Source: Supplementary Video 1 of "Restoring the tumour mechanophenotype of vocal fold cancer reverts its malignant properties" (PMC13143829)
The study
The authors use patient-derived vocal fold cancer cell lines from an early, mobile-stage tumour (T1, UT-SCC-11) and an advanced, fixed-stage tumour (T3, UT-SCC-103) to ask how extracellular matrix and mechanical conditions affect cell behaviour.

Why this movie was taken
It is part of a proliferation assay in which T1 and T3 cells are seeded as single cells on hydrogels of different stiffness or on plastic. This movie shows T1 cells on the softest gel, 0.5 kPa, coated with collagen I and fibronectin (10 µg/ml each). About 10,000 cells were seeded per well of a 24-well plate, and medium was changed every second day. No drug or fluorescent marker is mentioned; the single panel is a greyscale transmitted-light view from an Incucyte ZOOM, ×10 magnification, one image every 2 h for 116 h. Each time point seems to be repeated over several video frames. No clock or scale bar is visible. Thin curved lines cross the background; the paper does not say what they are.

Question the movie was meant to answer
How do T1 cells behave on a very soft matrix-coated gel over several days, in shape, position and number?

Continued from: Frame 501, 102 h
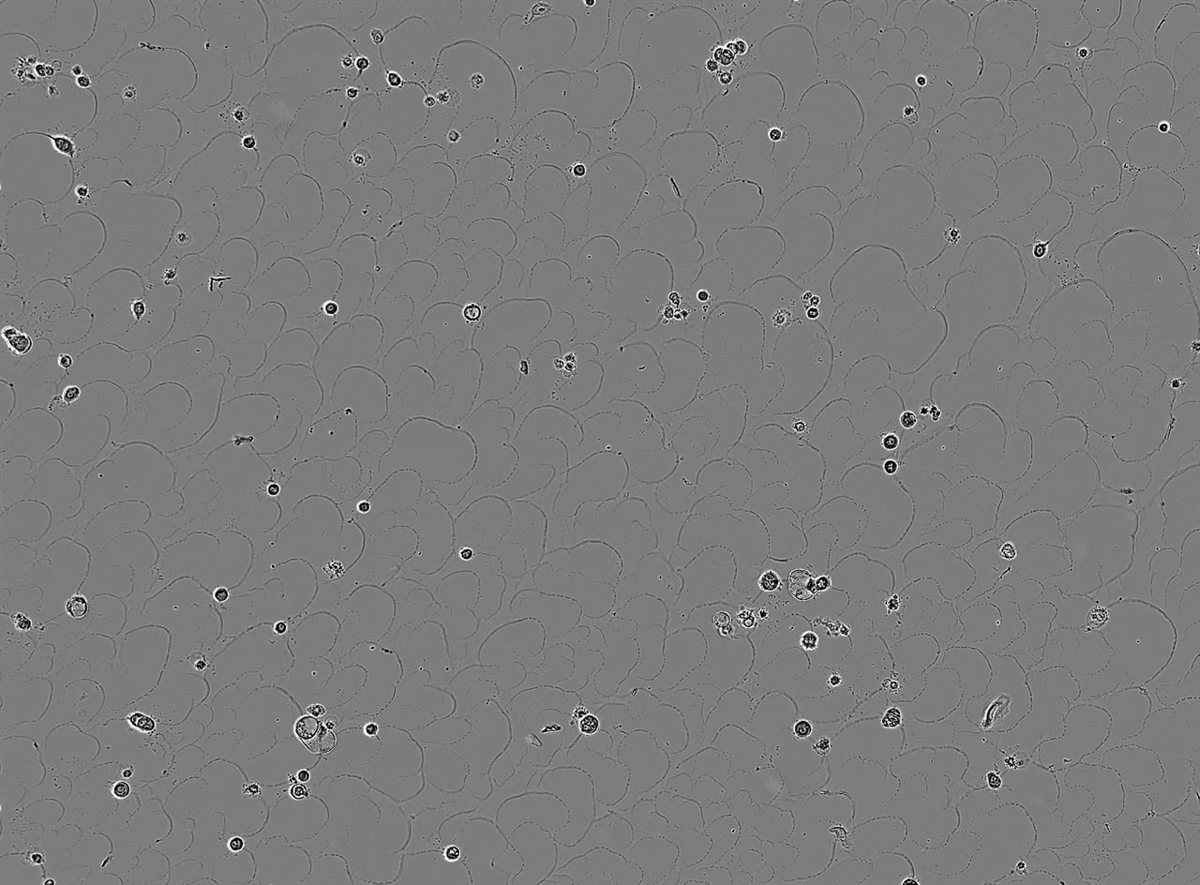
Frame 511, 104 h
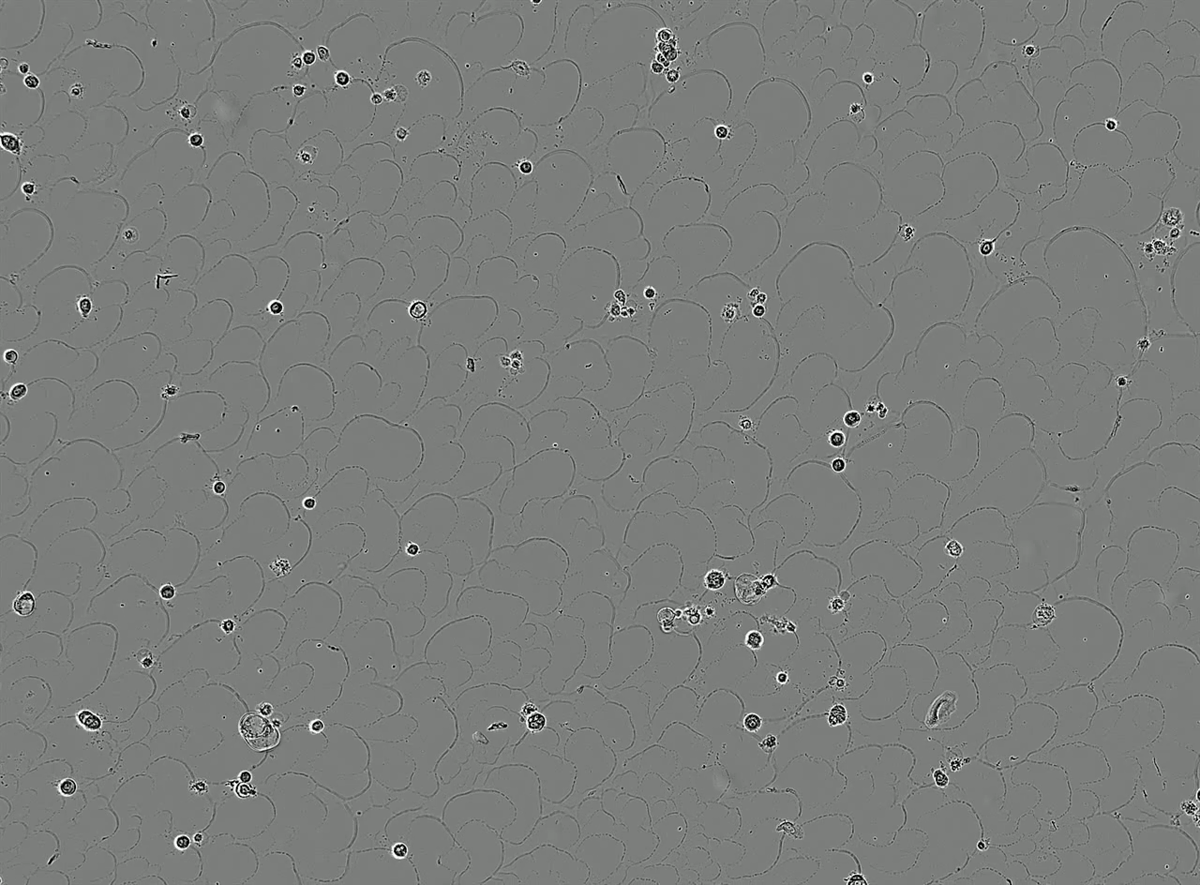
Apoptosis advances in the cell that turned ragged on its crease at 102 h. It stays in place right of the lower right-centre group but is now more granular, with a pale blister against its edge. Blebbing followed by failing membrane fits, and this strengthens the case for a genuine new death.

In the lower left, the large lobed body loses the division between its dense lobe and pale blister and becomes one large, rounded, vesicular body. Coalescing or swelling membrane is likelier than living cells compacting, though merger cannot be excluded. The multicellular upper-centre group rearranges into a more elongated stack, supporting a loose aggregate.

Loose material still resettles: a small body leaves one lower-left round cell while a similar one appears beside another. A granular body at left also vanishes as one appears farther down. Most round cells keep their places relative to the creases. The field shift brings in the right-edge clusters and removes the large left-edge body; number does not clearly rise.

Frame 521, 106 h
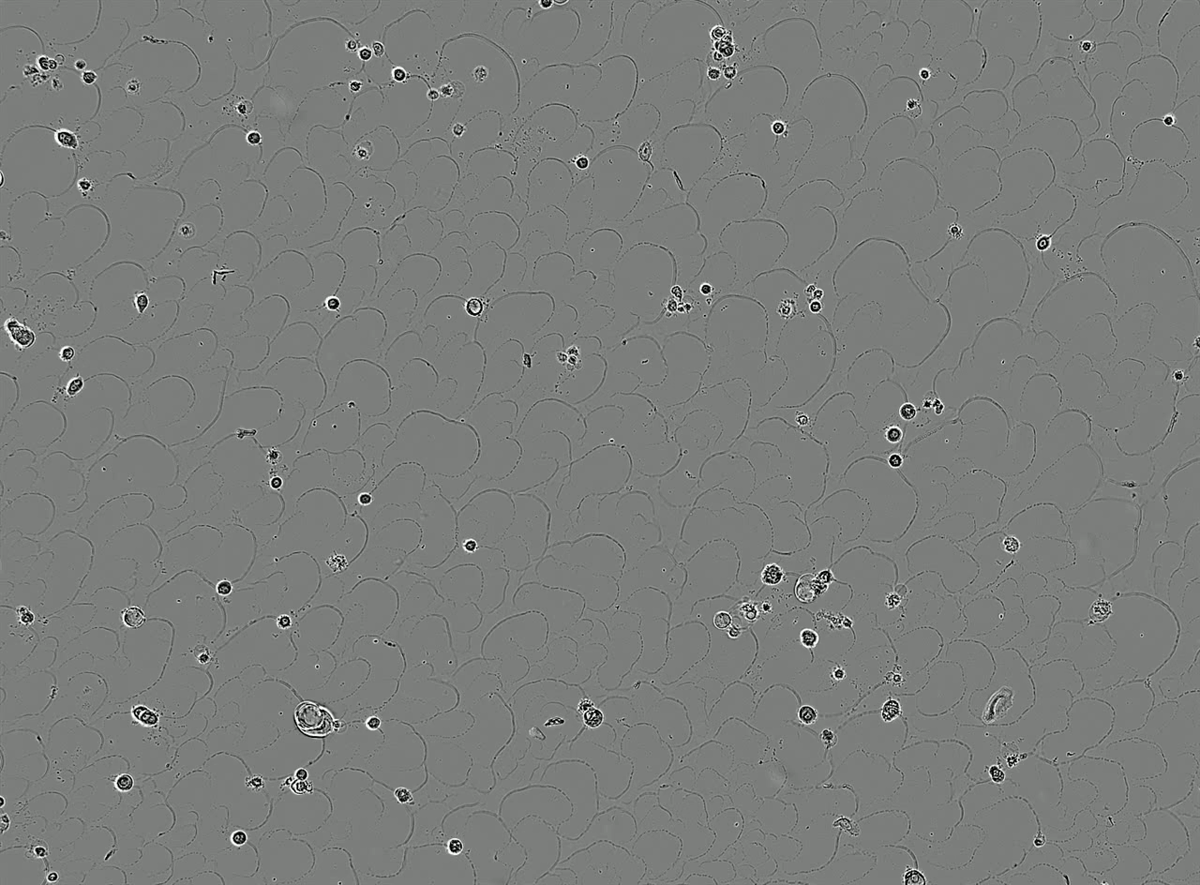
Membrane failure continues in the remains, while the attached cells neither spread nor clearly divide. In the lower right-centre group, the ruffled pale envelope draws into a smooth, rounded blister, and a neighbouring pale body separates more clearly from its debris as a sphere. Osmotic swelling of leaky membrane is likely. A small round cell below this group turns rougher, possibly early blebbing. The cell dying on its crease stays put with its blister, supporting the earlier reading.

The large lower-left body now has curved internal folds and has lost a small neighbour; a similar small cell appears on bare gel several diameters away, so detachment is possible, though uptake cannot be excluded. Loose material still resettles: a pale blistered body drifts at left, and a granular body leaves its place as a similar one appears beside a round cell. Most round cells hold their places on the creases.

The field shift restores the left-edge bodies; number does not clearly rise.

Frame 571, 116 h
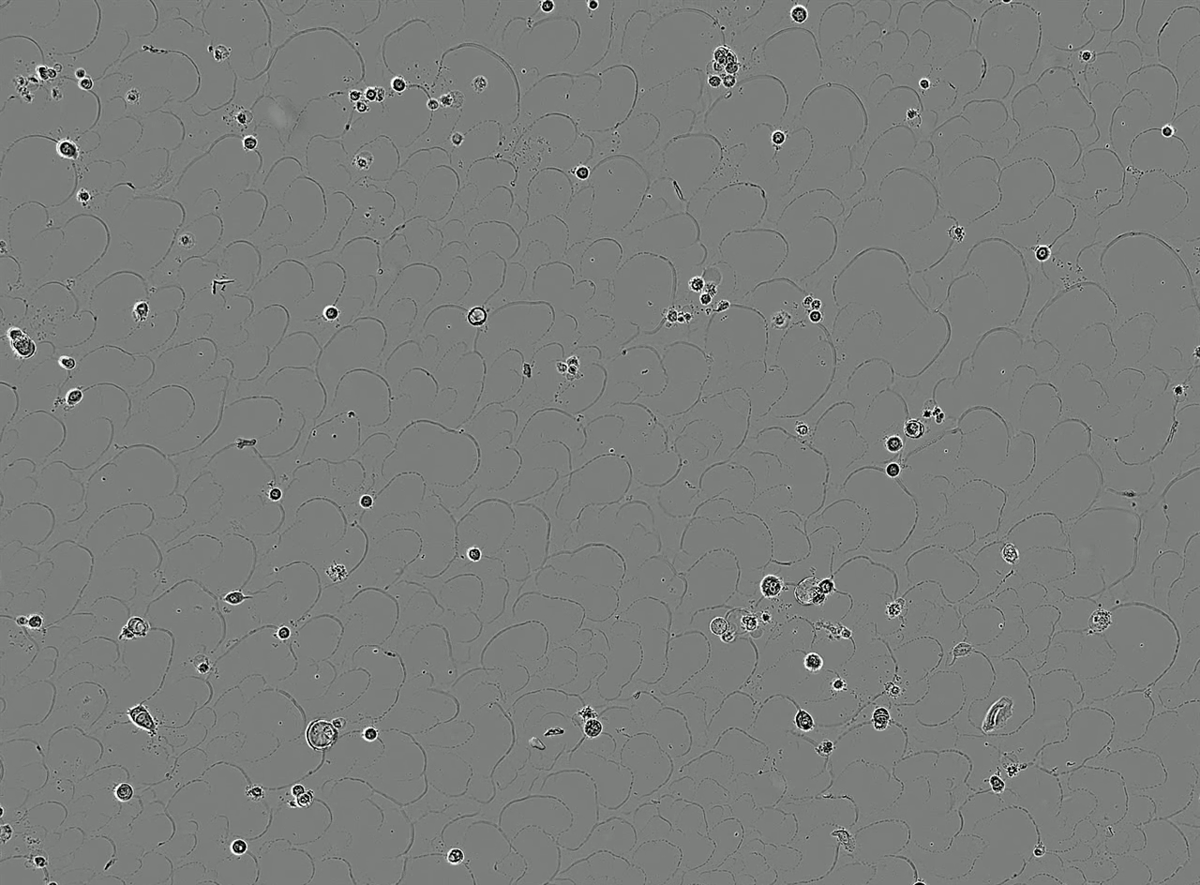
At the end of the movie, some cells can still grip this soft gel, but spreading remains occasional and the population does not clearly grow. At lower left, the multicellular oval that had repeatedly opened and compacted lengthens from about 109 h and becomes an angular body with short processes by 116 h. Nearby, a cell that had been round on its crease until 112 h puts out thin processes at 114 h and is a spindle by 116 h. Both probably reflect integrin adhesion and protrusion that reinforce weakly.

Death continues beside stable cells: in the right-centre row, one compact cell turns ragged and ends granular and swollen, while its two neighbours stay round and in place. The large lower-left body rounds up, with internal vesicles still visible, consistent with swelling membrane.

A pale body drifts steadily from upper centre past the central group to lower right, as ballooned remains did before 88 h. The central group also gains bodies, with no division seen. About 80 separate bodies are present at the start and at the end, so over 116 h survival and reversible contact outweigh demonstrable proliferation.

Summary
UT-SCC-11 carcinoma cells were given collagen I and fibronectin to bind, but on a 0.5 kPa gel that yields when pulled. At 0 h, many cells were angular or spindle-shaped. Most withdrew their processes within 2 to 6 h, and from then on rounded forms dominated. Probably contractility outweighed adhesions that the soft gel could not reinforce. Spreading remained occasional and reversible, including a joined pair at the top edge that stayed spread from about 22 to 43 h, and an angular body and a new spindle at lower left by 116 h.

Cells shifted short distances, met and compacted, probably through cadherins, but contacts could reopen, as in the lower-left chain at 73 to 75 h. Doublets rounded back into one body, died, or proved to be two cells that had met. Apoptosis-like blebbing continued throughout, and some bodies ballooned slowly, one in the upper left to nearly twice its area over about 70 h. Remains drifted and re-stuck, most strongly between 92 and 94 h, when about 20 of some 80 bodies changed place, while many round cells held on.

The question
The movie answers this for shape and position. Mixed spread and round forms at 0 h give way to mostly round cells within hours, with a few exceptions to the end. Living cells move locally and form loose, reversible groups, never a sheet; roughly half the bodies can be followed from 12 to 116 h, typically within a cell diameter of where they began, while long jumps mostly involve remains. For number, 83 separate bodies at 0 h and 77 at 116 h, never more than 87, show no growth, though groups and debris are counted too and living cells probably become fewer. No division is proven. In the companion movies, the same line with the same coating on 50 kPa gel or plastic spreads and builds large epithelial sheets by 116 h. On 0.5 kPa with Matrigel it stays mostly round, and the T3 line on this soft coating does too. Low stiffness is therefore the likely cause, with one field per condition as the limit.

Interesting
First, doublets fail. The lone cell near the centre that looked double at 31 h was one body by 33 h and turned ragged at 77 to 79 h, and the top-edge pair became one body by 47 h. Failed cytokinesis is possible: on 1.6 kPa fibronectin gels, about 23% of dividing fibroblasts fail after the bridge has formed (PMC4571092). Tight compaction or entosis, which loss of matrix adhesion can trigger (PMC5505699), would also fit. Reversion is fairly certain, its cause is not. Imaging every few minutes with histone and membrane reporters, plus counting nuclei, would distinguish them.

Second, some round cells persist on creases for days. One left of centre stays at its crease from 0 to 116 h, through contact with drifting remains, with no clear change in size. Its persistence is fairly certain; any protective effect of creases is a guess. Gels patterned with creases, with viability measurements, would test this.

Third, remains stick to living cells. At the right, a vesicular ball wraps a round cell from 33 h. The cell is smooth and about a third wider by 55 h, sheds a granular body from 79 h, and is still round at 116 h. Its survival is fairly certain, but uptake followed by release cannot be told from surface coating. Confocal imaging with a pH-sensitive label on dead cells, with and without engulfment inhibitors, would separate them.

